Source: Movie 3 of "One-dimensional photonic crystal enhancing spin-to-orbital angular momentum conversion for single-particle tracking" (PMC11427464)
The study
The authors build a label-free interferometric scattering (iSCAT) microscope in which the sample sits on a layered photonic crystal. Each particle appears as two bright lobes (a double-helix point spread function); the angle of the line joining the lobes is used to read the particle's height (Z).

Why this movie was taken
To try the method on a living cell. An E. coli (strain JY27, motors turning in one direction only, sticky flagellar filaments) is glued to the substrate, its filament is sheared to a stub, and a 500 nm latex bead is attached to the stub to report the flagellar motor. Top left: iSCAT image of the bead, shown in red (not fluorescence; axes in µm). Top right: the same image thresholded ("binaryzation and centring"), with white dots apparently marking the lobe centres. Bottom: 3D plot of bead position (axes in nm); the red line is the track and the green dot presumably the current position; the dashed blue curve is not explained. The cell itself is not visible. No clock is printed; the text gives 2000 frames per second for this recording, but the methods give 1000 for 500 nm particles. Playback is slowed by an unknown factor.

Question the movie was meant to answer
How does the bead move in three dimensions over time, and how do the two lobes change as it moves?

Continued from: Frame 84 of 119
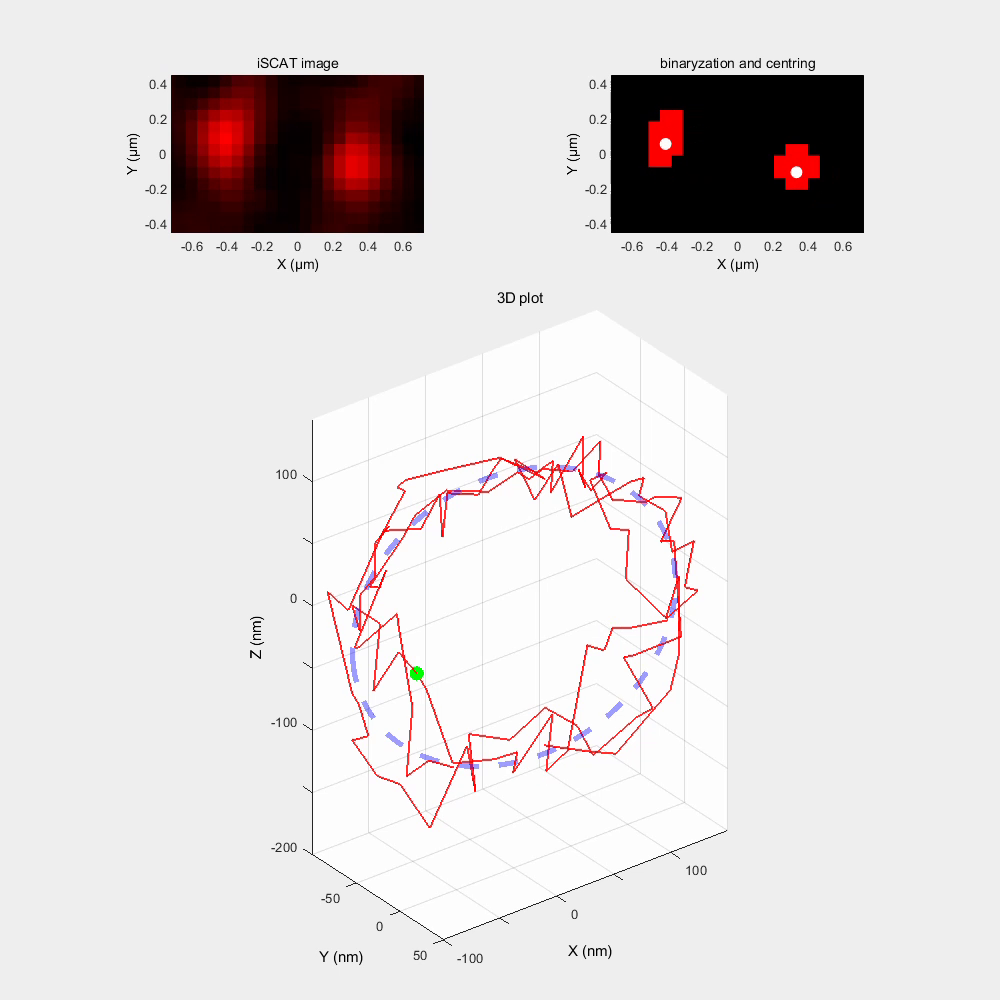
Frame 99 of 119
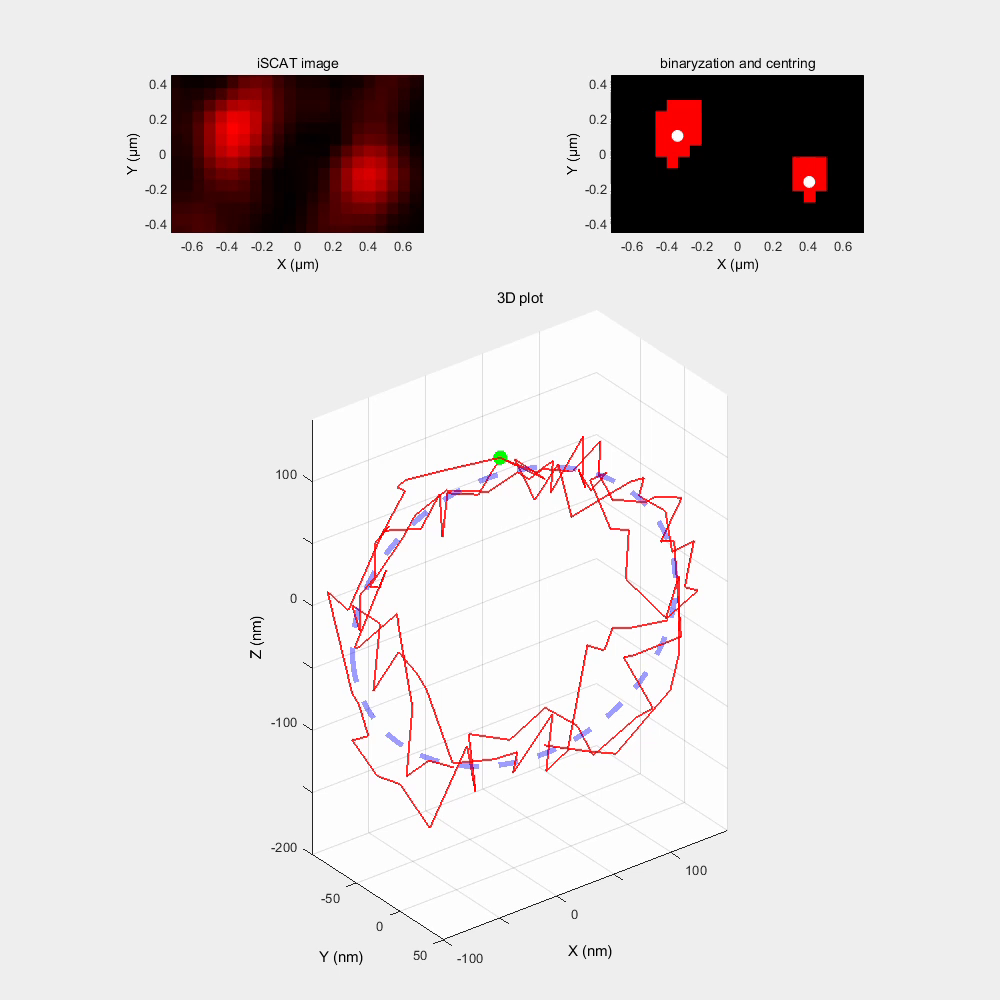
The motor carries the bead up the near flank and onto the crest for a third time, still in the same direction. The bead gains about 155–165 nm as the lobe line steepens from 12° to 19°, again matching the crest angle of both earlier laps and supporting lobe angle as a repeatable height readout. Lift and sideways motion separate clearly: X drifts back by some 35 nm, then recovers during the climb, and the bead finally moves about 70 nm in X at nearly constant angle.

The bead appears to slip early in the climb on the plot, but the raw lobe line keeps steepening there, so the motor did not reverse. It later runs 10–20 nm outside the dashed curve at the shoulder, probably through hook flexing.

Progress is about a third of a turn, slightly below average. The bead returns to the same crest position after about 43–45 movie frames, against 39–40 on the previous lap. That change says little about stators. The drag on a 500 nm bead at this speed is no more than about one stator's torque measured under a larger bead (PMC9426426), so losing a single stator might cause a far bigger slowing. Stator number usually changes over seconds to tens of seconds (PMC9464220), so ordinary fluctuation is likelier.

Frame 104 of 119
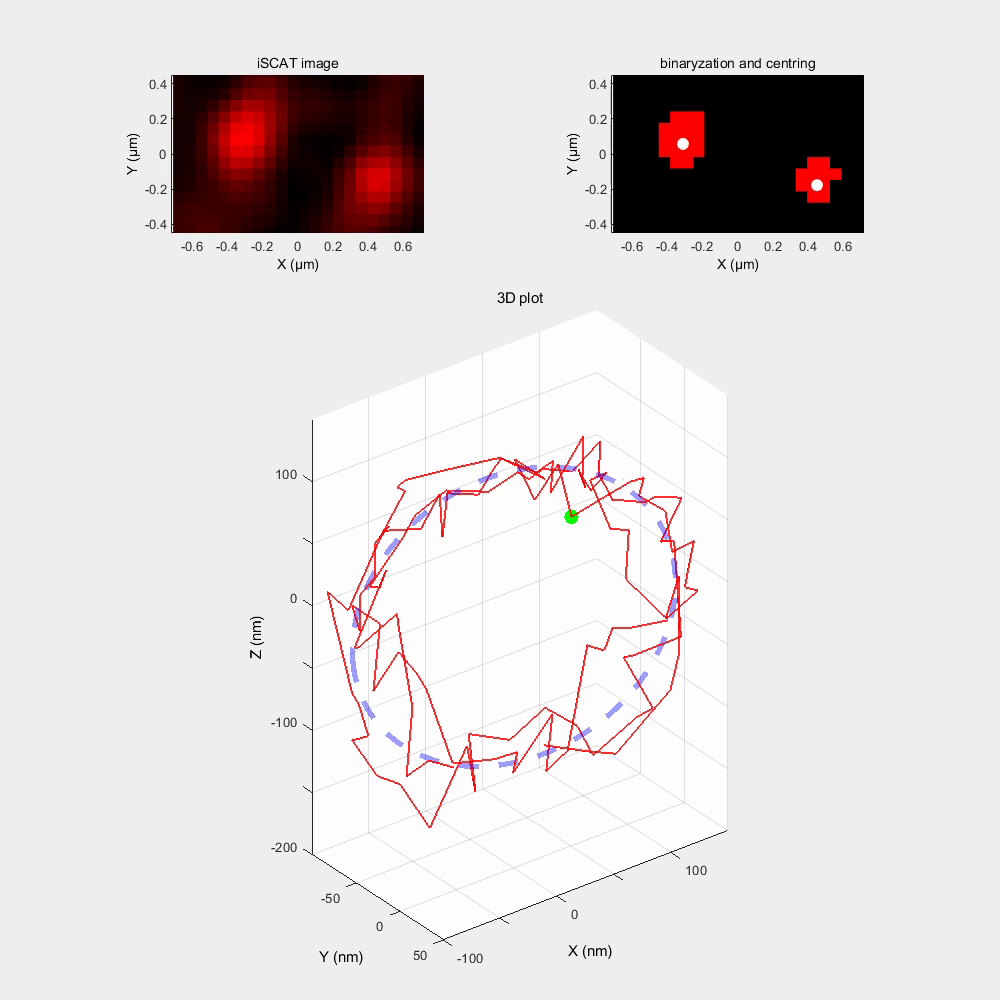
The motor carries the bead over the crest for a third time in the same net direction. The lobe midpoint shifts about 40–55 nm along X and 30 nm along Y. Plotted height falls by roughly 45–50 nm, but the lobe line in the raw image only eases from about 19.1° to 18.6°, a loss of about 10 nm, so the bead is still travelling along the crest.

The plotted path zigzags: the bead moves forward, slips back, drops inward, returns outward, then drops inward again. The sideways slip appears in the raw lobes, as about 20 nm of backward X motion for one frame, and is probably Brownian motion on the compliant hook. The two inward drops do not: the raw line stays near 19.3° through the first and falls by only 1° at the second. They are therefore mainly thresholding errors, as were the outward leaps near here on earlier laps.

Progress is about a tenth of a turn against roughly an eighth expected, within the scatter and no evidence of changed stator drive.

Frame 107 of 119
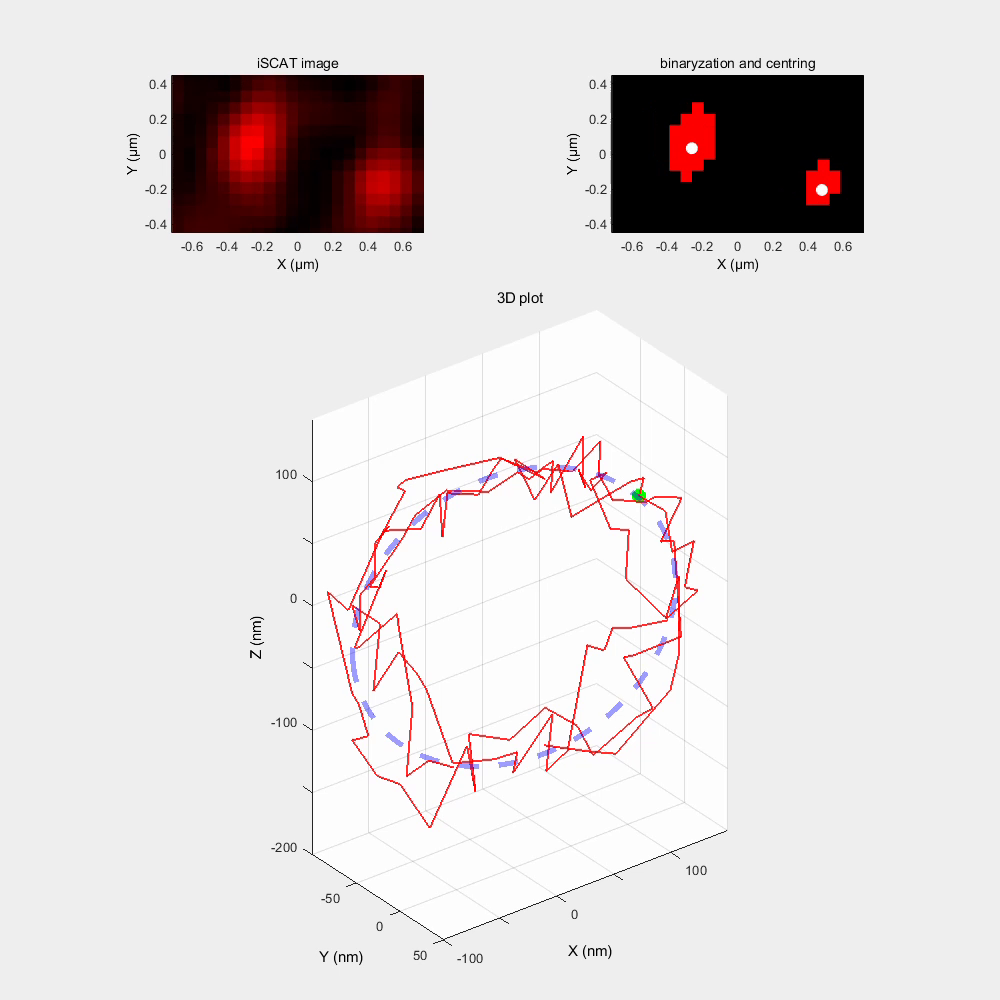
The motor still carries the bead the same way and now starts it down past the crest. The lobe midpoint shifts about 35–40 nm along X and 25–35 nm along Y. On the plot the bead regains about 35 nm of height in one step and then loses about half of it, ending close to the dashed curve. The raw lobe line changes far less, from about 18.6° to 19.0° and then down to 17.8°, a slow net descent of roughly 15–20 nm. The plotted recovery therefore mostly undoes a thresholding error, and hook flexing need not explain it.

Progress is about a twentieth of a turn on the plot and a fifteenth in the raw lobes, against roughly a thirteenth expected. All three laps have now gone somewhat slowly through the stretch from the crest to just past it, most of all the second. That pattern favours orbit-dependent drag, hook strain or a bias in the height readout over stator loss, though three laps are few.

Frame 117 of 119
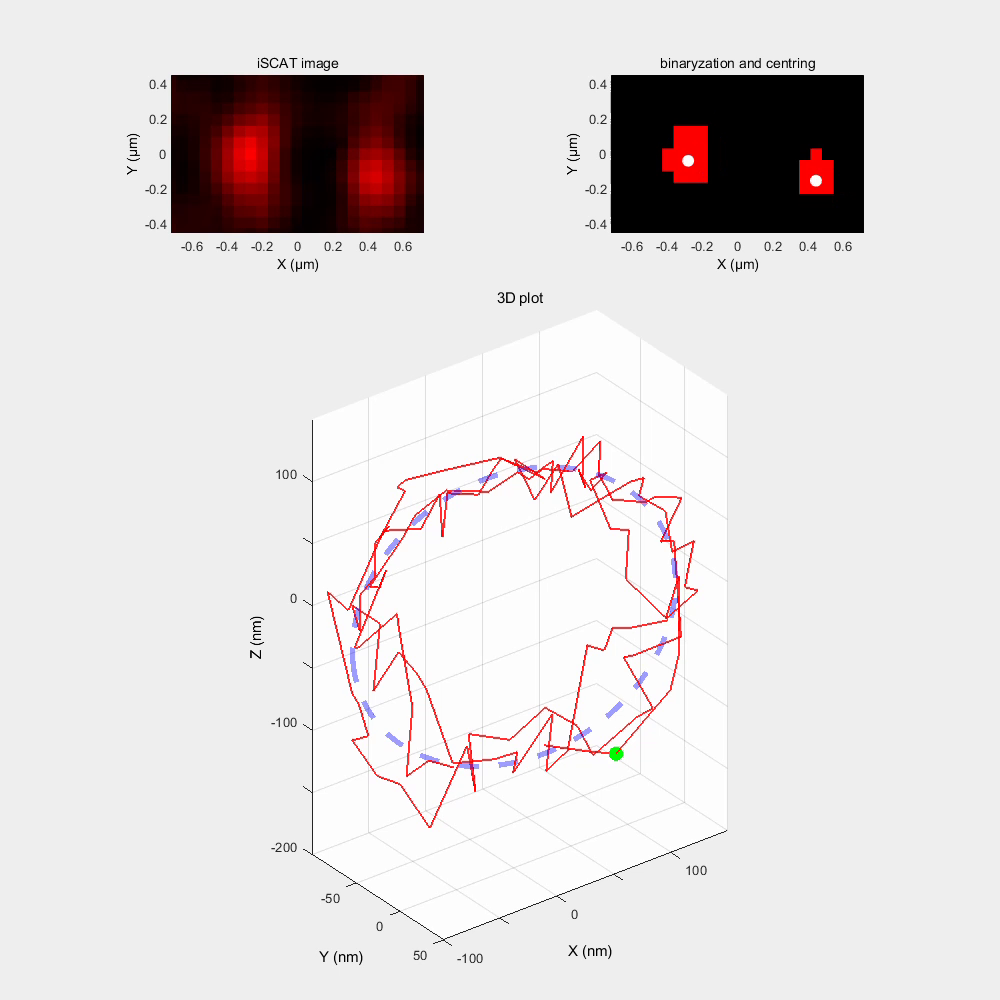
The motor sweeps the bead down the far flank for a third time, in the same net direction, covering somewhat more than a quarter turn, slightly above average. The lobe line flattens from about 18° to 9°, a fall of roughly 200 nm. The lobe midpoint first moves about 30–35 nm along X, then returns about 60 nm, as a steep orbit turning under itself requires.

The bead drops, wanders up to 15–20 nm outside the dashed curve, appears to slip back slightly, then falls fast, by 5–6° in lobe angle over the last three movie frames. The raw lobe line flattens at every step, so the slip is a thresholding error and not a motor reversal. Unlike earlier laps, the bead makes no deep inward swing here, which weakens my idea of a phase-dependent wobble and favours irregular hook bending.

All three laps slow near and just past the crest and hurry down this flank, favouring orbit-dependent hook strain, drag or measurement bias. Gravity on such a small latex bead is far too weak. Similar lobe angles recur after about 43 and 41 movie frames, so stator loss remains unsupported.

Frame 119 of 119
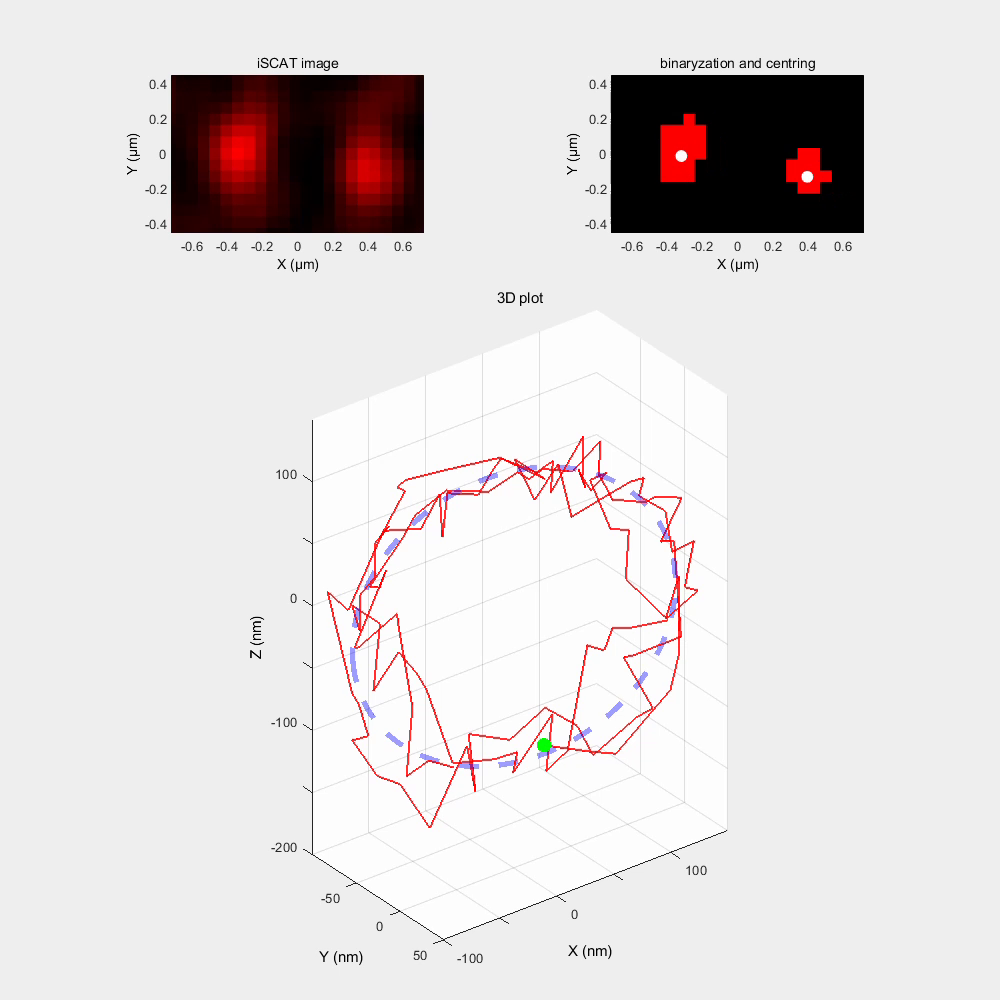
The motor carries the bead into the bottom of its orbit for a third time, still in the same direction, so sideways travel again replaces descent. The lobe midpoint moves about 45 nm along X and 20–25 nm along Y, while the lobe line stays near 9°. The second step is longer than the first, and the bead moves inward from outside the dashed curve to end on it. Progress is roughly a fifteenth of a turn, within the scatter of the average pace.

In all, the bead makes just under three turns in similar steep orbits, with the lobe line swinging mostly between about 9° and 19°. If each movie frame is one camera frame, that means about 25 turns per second at 1000 frames per second, or 50 at 2000. The lack of sustained reversal fits JY27's one-way motor, but about a tenth of a second or less is too short to test switching or stator exchange.

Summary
The bacterial flagellar motor is a rotary engine. From other work, ion-driven MotA/MotB stators push on the rotor's FliG, and torque passes through the rod and flexible hook. Here the glued cell's motor swings a bead on a filament stub against viscous drag.

Over 119 movie frames the bead makes just under three turns (about 2.9), always in the same net direction. It rises from near the bottom (frame 1), crosses the crest (about frames 18–25), and returns to the bottom near frames 36–40. The second lap crests around frame 57 and the third around frame 99, and the bead ends near the bottom (frame 119).

Laps take roughly 37–45 movie frames. If each is a camera frame, the motor turns at about 25 revolutions per second at 1000 frames per second, or 50 at 2000, and the movie spans about 0.12 or 0.06 s. There is no sustained stop or reversal, as expected for JY27, but so brief a record cannot test switching or stator exchange, which takes seconds to tens of seconds (PMC9464220).

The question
The bead circulates in a steep orbit of about 115 nm radius, whose axis lies within about 5° of the substrate plane, so the motor probably sits on the cell's side. Both lobes translate together with sideways motion, while the line joining them tilts from about 9° near the bottom (frames 1, 119) to 18–20° near the crest (frames 18, 57, 99). The lobes also move about 8% farther apart from bottom to crest on each lap. The angle can stay the same while the bead moves sideways (frames 33–36, 117–119), so it is not simply lateral position.

The movie answers partly. Repeated circulation and lobe rotation are clear. The plotted scale, about 22 nm per degree, roughly matches the focus-scan calibration in Movie 2 near these angles (about 25 nm per degree). However, plotted Z rises as the lobe line turns in the opposite sense to that in Movies 1, 2 and 4. Which way is away from the substrate is therefore uncertain. There is no motionless control or clock.

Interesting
First, the motor may run on very few stators. For a 500 nm bead orbiting about 115 nm off-axis, bulk-water drag gives roughly 70–150 pN nm. One stator gives about 160 pN nm under a 1 µm bead and 250 at stall (PMC9426426). Confidence is low: nearby surfaces and the stub add drag, and low proton-motive force is an alternative. Count labelled MotB, or vary bead size and illumination.

Second, all three laps slow near and just past the crest and hurry down the next flank. The stretch from crest to early descent takes 10, 14 and 11 movie frames against about 8 expected at constant speed. Hook strain, uneven drag or angle-to-height bias could cause this. Confidence is low to moderate with three laps. Map dwell over hundreds of turns, and repeat with stiffened hooks and a bead driven round a known circle.

Third, much of the track's jaggedness in height is not biological. Fits to the raw lobes halve the frame-to-frame angle noise (from about 0.8° to 0.4°). They remove the plotted leaps at frames 20 and 60, the dips at frames 52 and 102, and about half of the low plunge at frame 40. Some radial wandering remains and persists for several frames, notably a swing of 50–55 nm inside the ring around frame 75. Hook bending is a good candidate, since radial bead fluctuations report it in other E. coli motors (PMC9133114). Confidence is moderate. Compare a stuck bead, and motors with stiffened hooks or different speeds.

